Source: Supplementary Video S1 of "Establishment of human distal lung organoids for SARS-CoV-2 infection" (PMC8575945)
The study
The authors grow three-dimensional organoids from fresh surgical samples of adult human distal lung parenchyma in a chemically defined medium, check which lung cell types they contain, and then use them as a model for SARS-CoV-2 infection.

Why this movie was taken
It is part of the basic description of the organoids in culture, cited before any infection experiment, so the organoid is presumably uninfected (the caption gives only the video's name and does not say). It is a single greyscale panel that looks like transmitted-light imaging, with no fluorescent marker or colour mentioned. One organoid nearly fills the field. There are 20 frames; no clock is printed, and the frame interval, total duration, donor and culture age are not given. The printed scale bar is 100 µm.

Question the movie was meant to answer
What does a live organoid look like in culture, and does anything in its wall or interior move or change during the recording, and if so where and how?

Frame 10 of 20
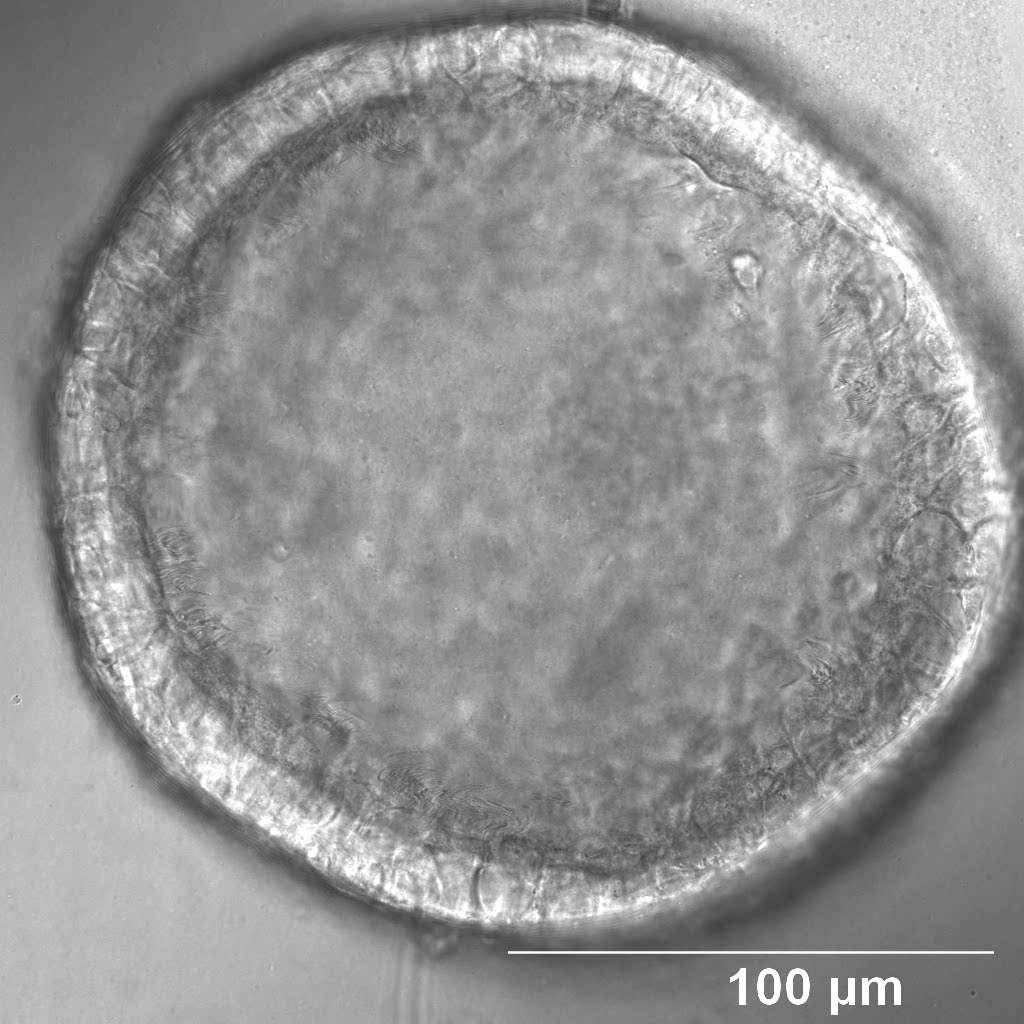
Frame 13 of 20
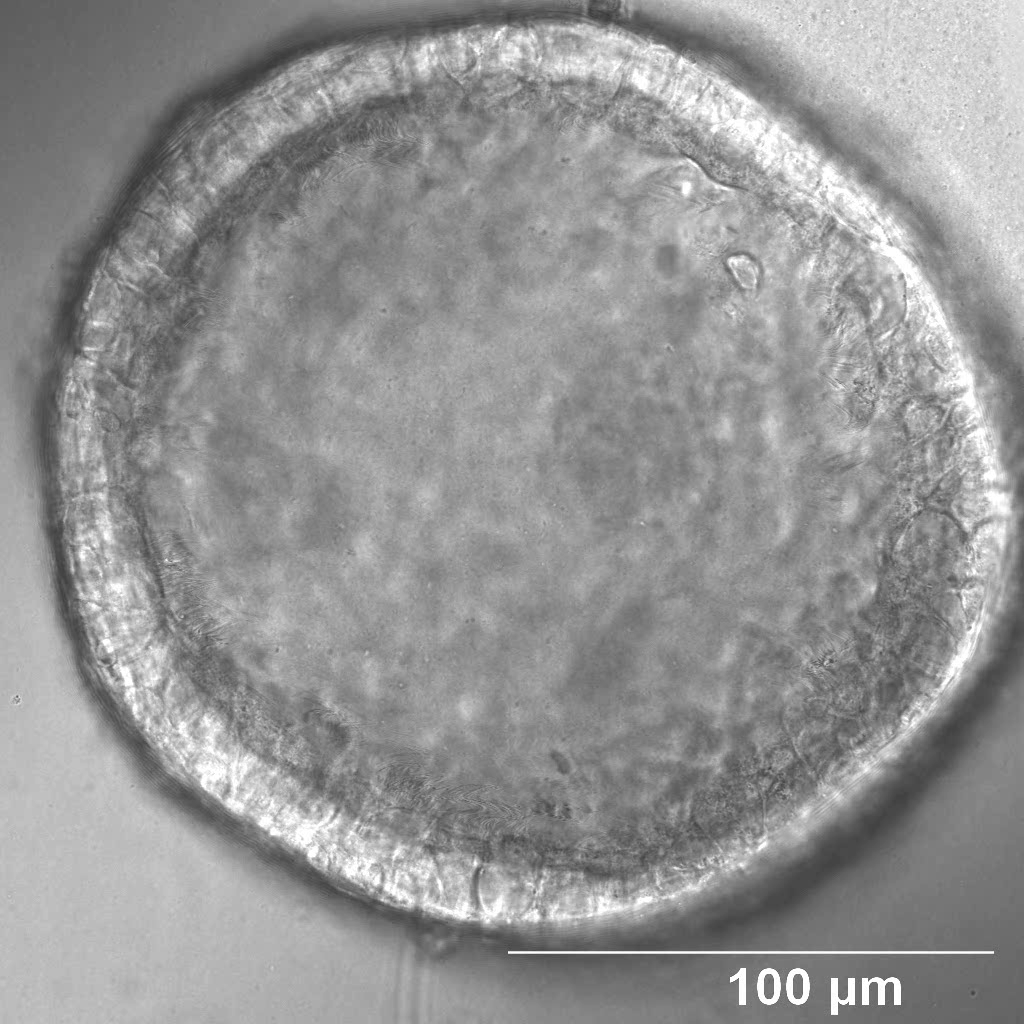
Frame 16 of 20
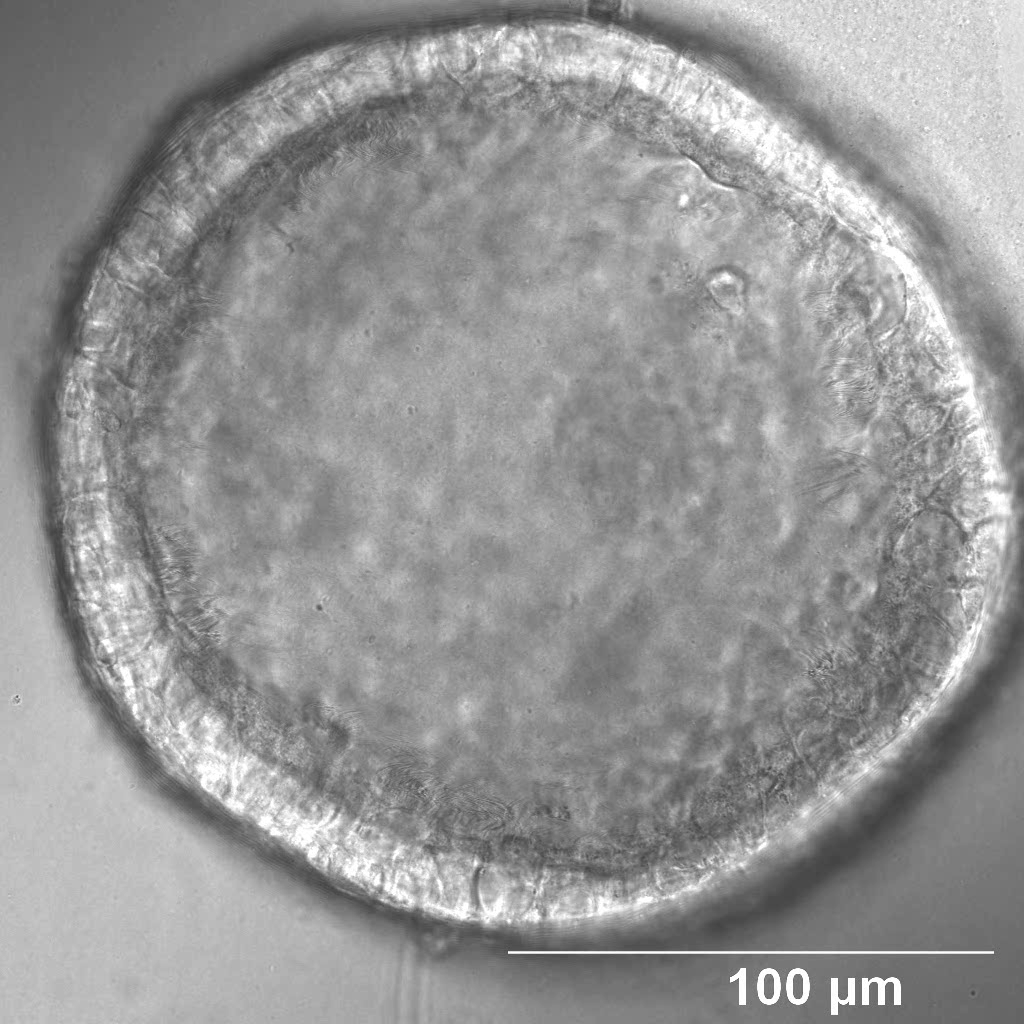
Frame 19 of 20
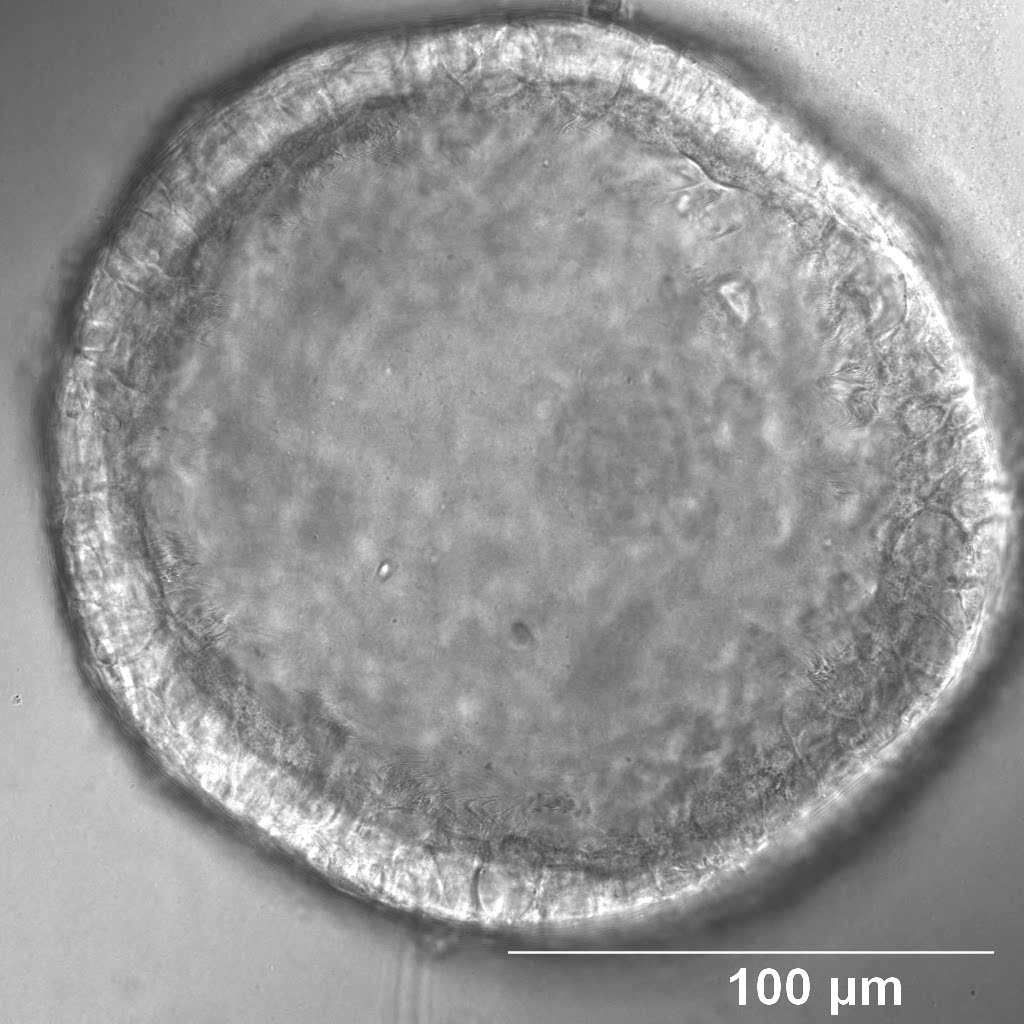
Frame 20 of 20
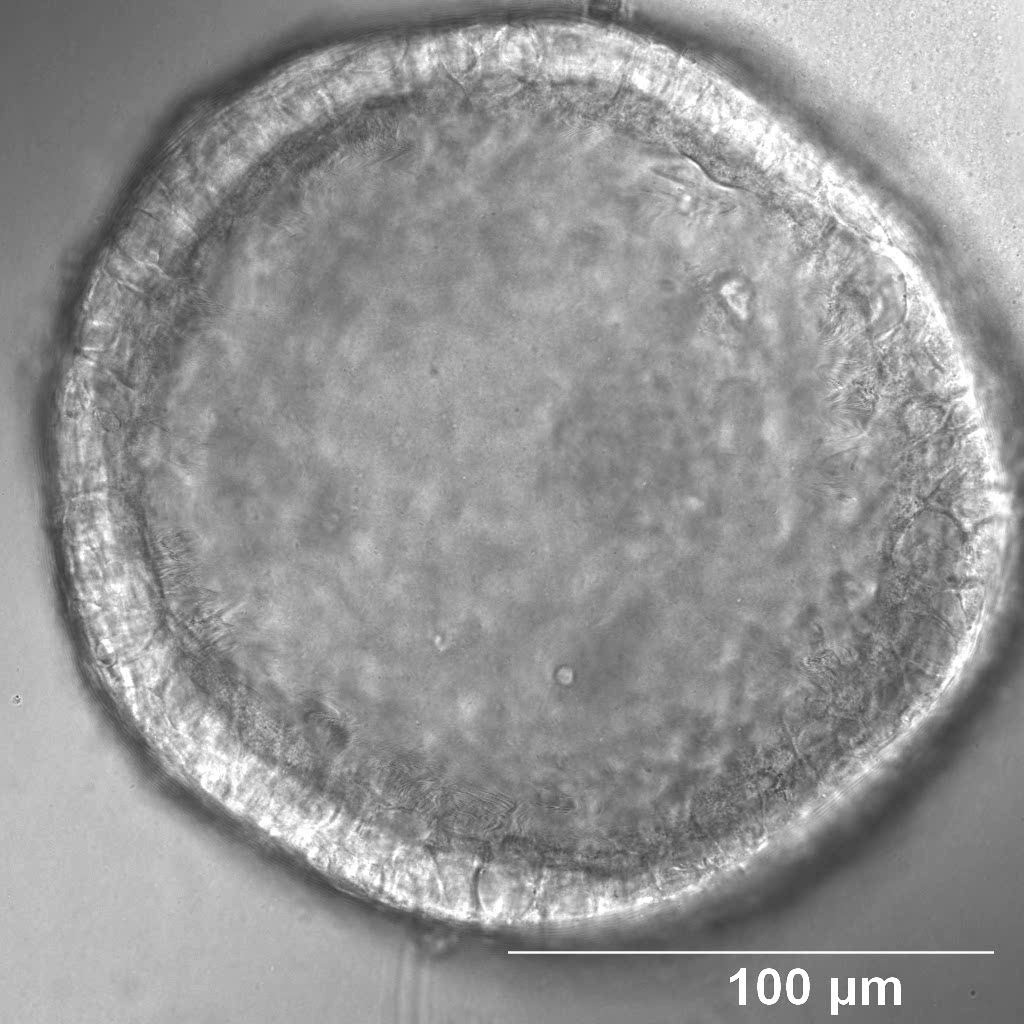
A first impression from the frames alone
Tethered luminal material yields suddenly, then partly recoils like a viscoelastic mucus strand. Seen in the frames: the 7 µm body holds position to about 1 µm for many frames and edges slightly at frames 14–15. It then jumps about 4–5 µm away from the wall at frame 16 and goes further at frame 17. The small body near the fold follows, reaching roughly 3–4 µm from its old place at frame 17. By frame 20 it has crept back about 1–1.5 µm toward the fold in steps, and the large body has recovered part of its sideways shift. The notes recorded the jump and arrest but not this recoil. The cell borders stay still, so the wall did not pull the material. Inference: an adhesive contact slipped or a strand gave way under ciliary load, then the strand stored and returned part of the strain. Mucus gel is known to be viscoelastic, but no marker here identifies the material as mucus.

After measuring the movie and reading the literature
Held blob inside lung organoid slips, partly returns
Inside one small ball of human lung tissue whose wall carries what look like beating hairs, three neighbouring specks of loosely held material jumped together about 4 to 8 micrometres away from the wall and then moved back by 1 to 3 micrometres, although it is not shown that a stretched strand pulled them back.

What cannot be tested comes first. This is one event in one organoid in the paper's only movie, with no clock, focal stack or mucin label. A mucus strand storing and returning strain is therefore an inference.

The authors describe the film in one sentence, as rocking cilia driving mucus movement. Near an inward fold of the wall, beside cilia-like arcs, luminal material sits almost still for fourteen frames and then slips. All three bodies that could be followed jump: the large refractile one about 7 µm by frame 17, the small one beside the fold 3.9 µm, and a dark out-of-focus one about 8 µm. The wall moves less than 0.1 µm, so drift and contraction are excluded. The large body then stays still to 0.2 µm: it was re-caught, not set free.

The backward movement is probably real as a measurement. Along a common axis, all three bodies return between frames 17 and 20, by 1.3, 0.95 and 2.4 µm. Each exceeds all eleven pre-jump comparisons, and their sum (4.7 µm) far exceeds the largest pre-jump value (0.3 µm). That strengthens the first reader's point. Several measurements go the other way. Frame 17 was picked as the peak, the axis was chosen afterwards and the windows overlap. With frame 17 left out, only the small body still returns beyond its null; the large body does not move back at all. In total distance, the small body made a bigger move once before the jump. The large and dark bodies' single steps barely exceed their earlier maxima. Coupling between the bodies before the jump is weak. The large body lost fine contrast at frame 16, which means tilt or a depth change.

So slip and re-arrest of weakly held luminal material is the best account (about 0.65). Elastic return is a reasonable but unproven cause of the backward shift (about 0.35), about level with an extreme of beating-driven jiggle at frame 17; tilt and active pushing by cilia or flow also remain. Fig. 1 shows ciliated cells and MUC5AC in other, fixed organoids, so mucus is plausible, not shown.

The kind of behaviour is known. Abrupt recoil in cystic fibrosis pig airways was attributed to elastic mucus strands; anchoring by goblet-cell mucin was proposed in piglets and modelled as breakable bonds; swirling mucus is an established readout in ciliated human organoids. What remains new is one micron-scale slip and partial return inside a closed distal lung organoid. High-speed imaging with a mucin label, a focal stack and a reducing agent would decide the cause.

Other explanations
1. Beating-driven jiggle caught at an extreme in frame 17, then rest at a new place: about 0.35 for the return. For: the large body's return is one step; pre-jump steps reach 1.15 µm (large) and 1.80 µm (dark); ciliary patches are uncorrelated between frames, so the film undersamples the beat. Against: all three return together, more than any pre-jump window, and the small body still returns with frame 17 left out.

2. Tilt or depth change projected into the image: about 0.2 for the return. For: lasting loss of fine contrast at frame 16; small body changes shape at frames 17-18. Against: large body's appearance is stable over frames 17-20 (match 0.87-0.97) during its return. No focal stack, so not excluded.

3. Cilia or a luminal flow swirl pushing the clump back (active, not elastic): about 0.1, untested. Specks appear in the lower-left lumen in frames 17-20 of the supplied sheet; my speck count was too noisy, and high in frames 1-3 too, to test a flow pulse.

4. Wall contraction or stage drift: <0.02; wall <=0.09 µm.

5. Shed cells or debris rather than mucus: not excluded; concerns identity only.

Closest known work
Nearest, opened: PMC9060506 (passages). In CF pigs, microdisks moving forward abruptly recoiled to near their start; a disulfide reducer largely removed this; elastic gland mucus strands inferred. Same: pull, then backward movement of airway mucus. Differs: centimetre scale, pig trachea, near-complete return, chemical test.

PMC5596833 (passages opened): piglet mucus bundles move slowly and unevenly; MUC5AC from goblet cells proposed as a multi-site anchor. Same: transient holding. Differs: explant, no recoil in passages read.

PMC10661087 (passages opened): model of elastic strands with breakable goblet-cell bonds; variable speed and pinning. Simulation plus pig trachea.

PMC8647008 (passages opened): human airway organoids with cilia; a 'mucosal swirl' is used as a readout and is absent in four PCD patients' organoids. Same: cilia-driven luminal mucus in a closed organoid. The passages read mention no slip and return.

PMC5799192 (passages opened): mucus swirls on flat human bronchial cultures, with viscoelastic mucus discussed. Differs: flat culture.

Left as new: one micron-scale slip, re-arrest and partial return inside a closed human distal lung organoid, with the elastic cause unproven.

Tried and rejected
- Threshold segmentation of the large body failed in many frames; the first small-body and dark-body trackers jumped to wrong spots in some late frames. Replaced by restricted-window and template tracking. The coarsest dark-body fit hit its window edge and was dropped.
- The granular patch and lower cluster could not be followed across the jump, so 3 bodies, not 5, carry the count.
- Phase-matching frames to the ciliary beat: no usable lag correlation.
- Coupling before the jump: p 0.05, 0.05 and 0.69; does not establish one connected gel.
- Leaving frame 17 out: the large body's return vanishes and the dark body's falls within its null. Against the creeping-relaxation reading.
- Counting specks for a flow pulse: too noisy to use.
- No yield-recoil curve was fitted: four frames without a clock cannot constrain it.
- Injection of known shifts recovered them to 0.01 µm, but only without a change of appearance, so it does not cover the jump itself.

